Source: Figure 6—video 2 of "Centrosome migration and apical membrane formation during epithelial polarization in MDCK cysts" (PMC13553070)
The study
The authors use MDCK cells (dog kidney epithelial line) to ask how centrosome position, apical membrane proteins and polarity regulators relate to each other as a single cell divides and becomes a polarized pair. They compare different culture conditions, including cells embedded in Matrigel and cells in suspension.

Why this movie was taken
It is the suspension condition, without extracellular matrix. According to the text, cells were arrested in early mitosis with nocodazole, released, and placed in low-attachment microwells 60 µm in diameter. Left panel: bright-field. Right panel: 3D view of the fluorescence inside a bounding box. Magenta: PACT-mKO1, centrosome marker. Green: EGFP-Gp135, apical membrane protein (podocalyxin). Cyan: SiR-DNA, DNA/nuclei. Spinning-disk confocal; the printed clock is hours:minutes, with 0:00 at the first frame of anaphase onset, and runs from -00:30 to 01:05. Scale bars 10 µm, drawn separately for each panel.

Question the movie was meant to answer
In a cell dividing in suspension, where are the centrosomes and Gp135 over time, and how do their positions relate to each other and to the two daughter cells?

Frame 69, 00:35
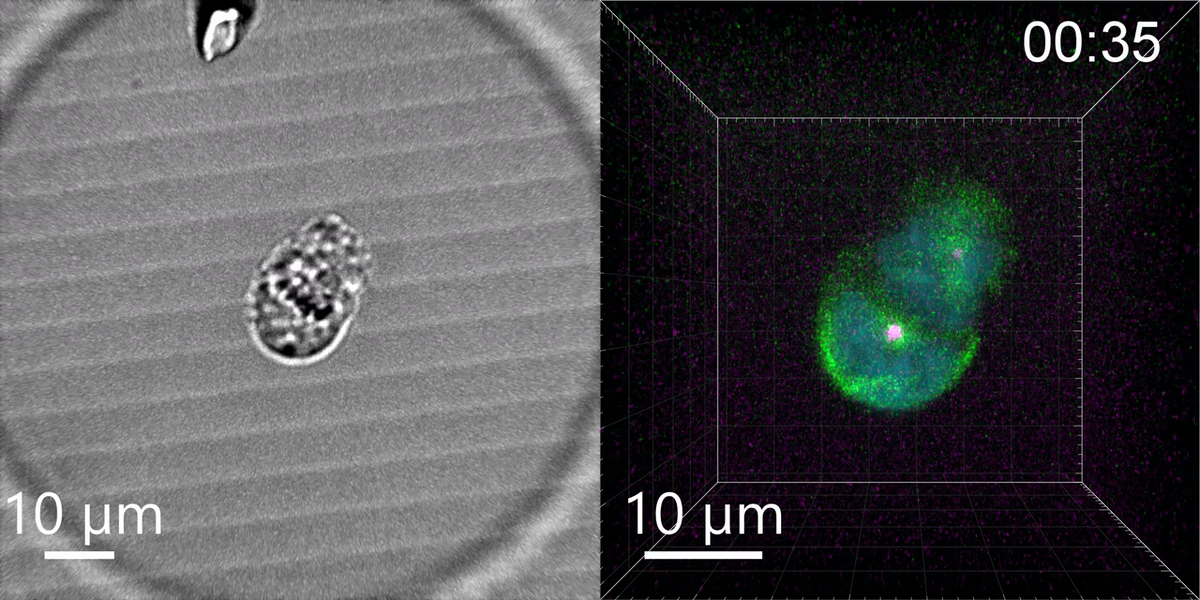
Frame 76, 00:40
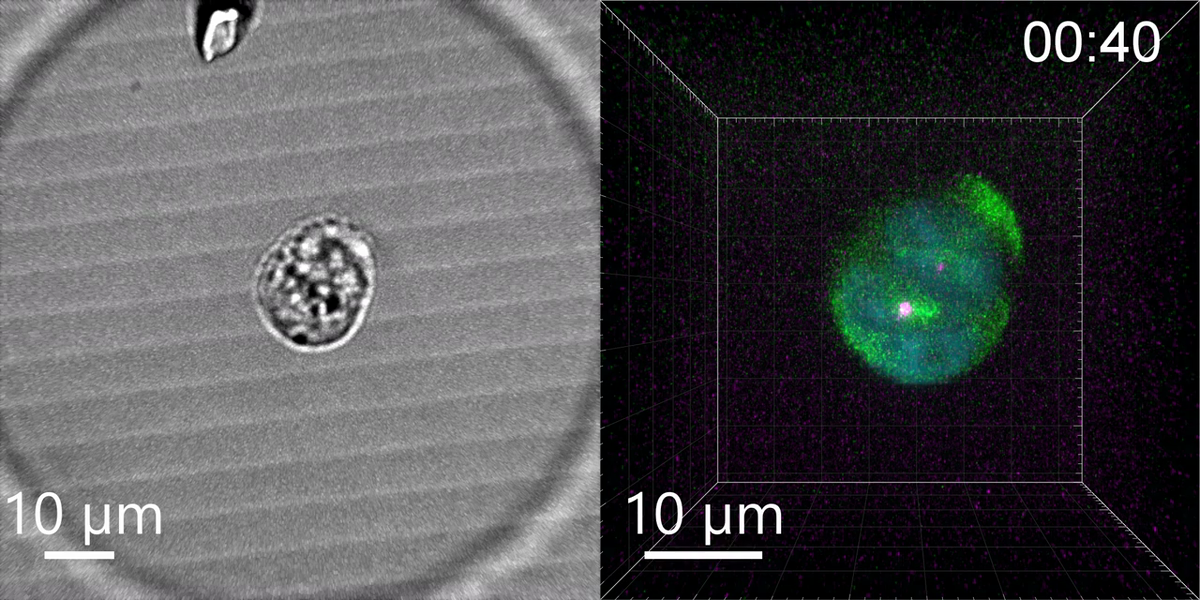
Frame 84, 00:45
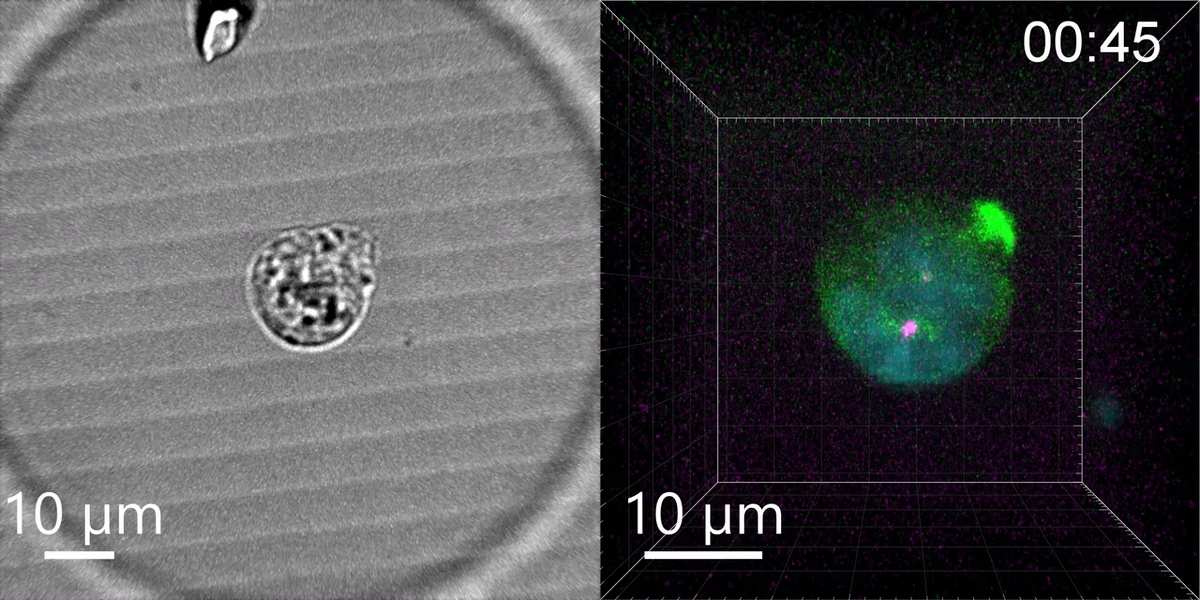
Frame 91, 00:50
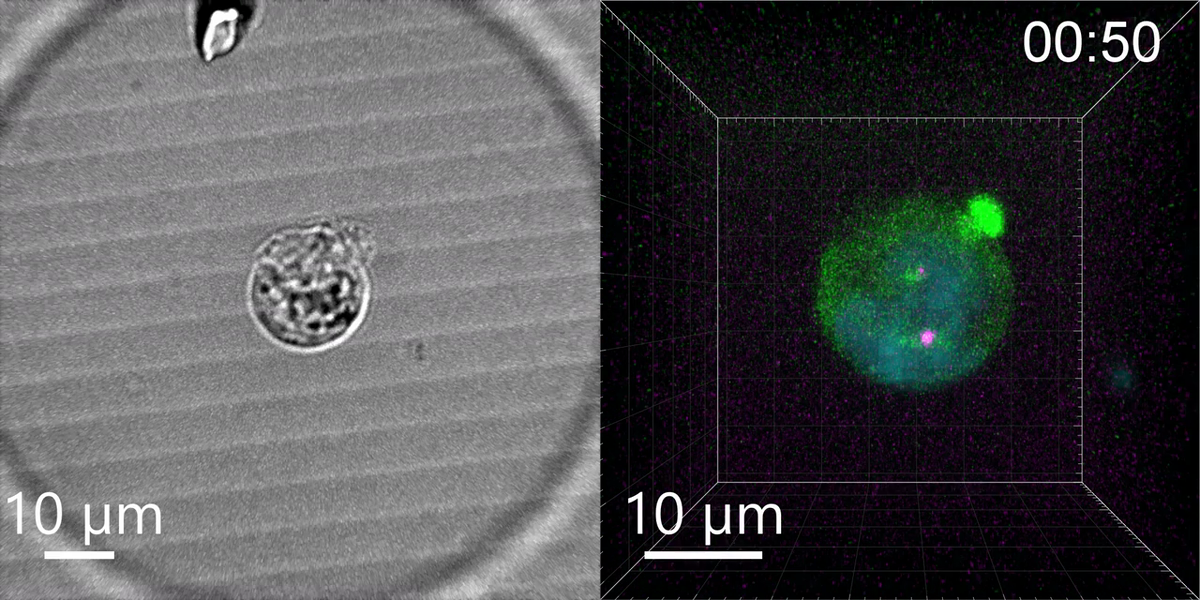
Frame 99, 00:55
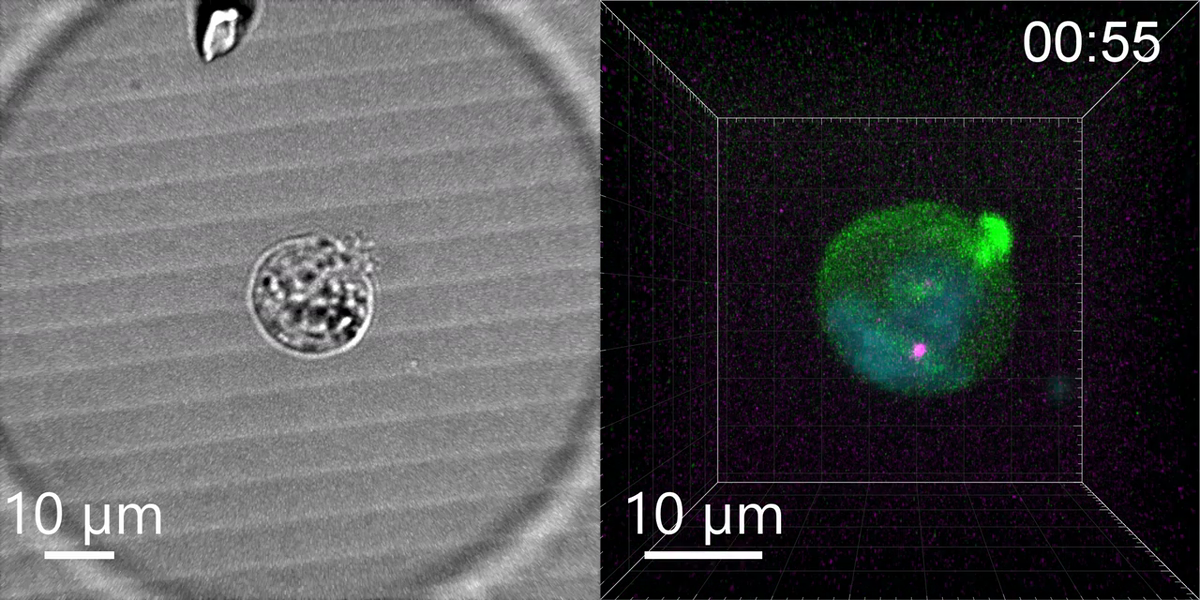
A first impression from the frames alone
One daughter takes a cup shape and its nucleus becomes a peripheral crescent: possible cell-in-cell (entosis-like) event between sisters. At 00:35 the brighter-centrosome daughter has a deeply indented nucleus facing its sister, and its Gp135 band reaches up both flanks. By 00:55-01:05 the outline is one sphere about 17 µm wide, near the mother's size. One DNA mass lies as a crescent against the cortex beside a more central mass, and the last outward feature is a Gp135-rich tuft that shrinks back flush. Matrix detachment and mitosis are both known to promote entosis in epithelial cells, where the host nucleus becomes a crescent and the invading cell's rear is rich in cortical actin and blebs. The tuft could be that rear being drawn in. This is a guess: an end-on view of a compact doublet could look the same.

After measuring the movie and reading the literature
Two sister cells press into one ball
In one floating dog kidney cell pair, the two daughters round up into a single lopsided ball about 40 minutes after dividing; this looks a little like one cell swallowing its sister, but the main signs also appear in ordinary pairs and the flattened view cannot show whether any enclosure happened.

The decisive test, slices or a membrane marker at 50-65 min, cannot be run on this file. Everything below concerns 1 of 1 pair dividing in suspension and seven relevant time points.

A cell that divides without matrix normally makes a doublet, two half-balls pressed together. The first reader saw one daughter become a cup and suspected that it was swallowing its sister.

The rounding is real: aspect ratio falls from 1.83 at 25 min to 1.02-1.05 at 60-65 min, giving a ball of 17.2-17.6 um, close to the mother's size. It is also ordinary. Three of three control divisions in Matrigel round up, and two half-volume cells must make a ball of that size.

The hollowed nucleus does not support swallowing. Its dent toward the sister is 1.11 um at 15 min, before the cells close up, and 0.84 um at 35 min. A similar dent appears in a control pair whose two cells plainly lie side by side (fig3 video 2). The late crescent is not resolved, because the nuclei merge in projection from 40 min. The tuft keeps its signal and still sits outside in bright field at 65 min.

Three features keep the idea alive. DNA lies 0.25-0.35 of a radius off centre, against at most 0.21 in four of four other movies, though one of those has poor masks. Bright field at 50 min shows a small cap on a larger cell, by eye. A Gp135 patch travels along the rim from about 225 to 141 degrees between 40 and 55 min, then joins the tuft, while cortical DNA stays put; this survives changes of circle and colour subtraction at all times but 45 min. It could be a closing lip, or Gp135 spreading over the outer surface, as the authors describe. Which cell owns that rim is untested.

The nearest paper whose passages I read, Durgan 2017, reports daughters engulfing each other in adherent, Cdc42-depleted human bronchial cells. Only the unattached MDCK setting and the Gp135 pattern would be new. The source paper calls this a doublet and no passage I found mentions enclosure, but none of its figures could be opened.

I give lopsided compaction 52%, enclosure 25%, furrow regression 18%, a view effect alone 5%. The authors' z-stack could settle it: one free surface means enclosure, two mean a doublet, no membrane between the nuclei means regression. Their other two measured suspension cells would show whether it recurs.

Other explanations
Tests needed first: orthogonal slices, a membrane marker, an impermeant dye and ROCK inhibition. None can be run on this file.
(A) Entosis-like partial or full enclosure, about 25%. FOR: cap sinking into a larger cell in bright field; flank Gp135 edge reaching the tuft; granular tuft at the last exposed site; dim centrosome central (0.12-0.21 R), bright one moving outward (0.35 to 0.58 R); invading MCF10A cells have blebs and an ezrin-rich rear. AGAINST: dent predates contact and has a match in a two-sided control pair; crescent not resolved; tuft stays outside and keeps its signal; no vacuole or ring; movie ends at 65 min; 0 of 4 other movies show it.
(B) Furrow regression to one binucleate cell, about 18%. FOR: nocodazole, no attachment, a single smooth ball with no visible septum; incomplete cytokinesis in suspension is known in other cells (abstracts). AGAINST: full bright interface at 25 min, cap boundary still seen at 50 min, authors call the product a doublet.
(C) View effect alone, about 5%. AGAINST: bright field, an independent view, shows the same rounding.

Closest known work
Nearest, passages read: PMC5505699 (Durgan 2017). Same: entosis during or shortly after mitosis, including daughters engulfing each other (Video 3 legend). Differs: human 16HBE, adherent, Cdc42-depleted, pair then enters a neighbour. Left as new if enclosure is real: unattached MDCK pair with no such depletion, and Gp135 marking rim and tuft.
PMC4091095 (Purvanov 2014, passages read): unattached MCF10A, blebbing ezrin-rich rear; not described as sisters in the passages read.
PMC5624876 (Garanina 2017, passages read): crescent outer nucleus, adherent A431 and MCF7.
PMC11609601 (passages read): inverted Gp135 in MDCK doublets is ordinary.
PMC8016639 (passages read): MDCK in suspension for 7-14 days, no first-division imaging in the passages read.
PMC3741384 (abstract only): incomplete cytokinesis in suspension, rival B.
Wan 2012 on Par3-Lgl and entosis: known only through Durgan's citations; two searches did not find it.

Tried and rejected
Roundness and size as evidence: rejected, 3 of 3 control divisions round up. Nuclear dent as evidence: rejected after a new test, it predates contact and has a control match; my earlier statement that the cup was absent from the other movies is withdrawn. Nuclear masks in fig2 video 1 (ragged chromatin, dents 1.0-2.1 um, mostly not toward the sister) and fig3 video 1 (cytoplasm leaks into the DNA channel, nuclei merged in 5 of 6 frames) are poor controls; one fig3 video 2 value (2.74 um) is a mask break; the aggregated pair merges from frame 15. DNA-free arc: rejected. Fig3 video 1 DNA offset rests on poor masks too. Tuft drawn in: rejected as stated. Falling DNA signal: not used, bleaching and overlap. First outlines leaked and the first rim circle was too large, replaced by a check, whose fit is poor at 40 min (residual 4.7 px). Bright-field circles at 20-35 min lock on wrong edges. Dim control outlines excluded.

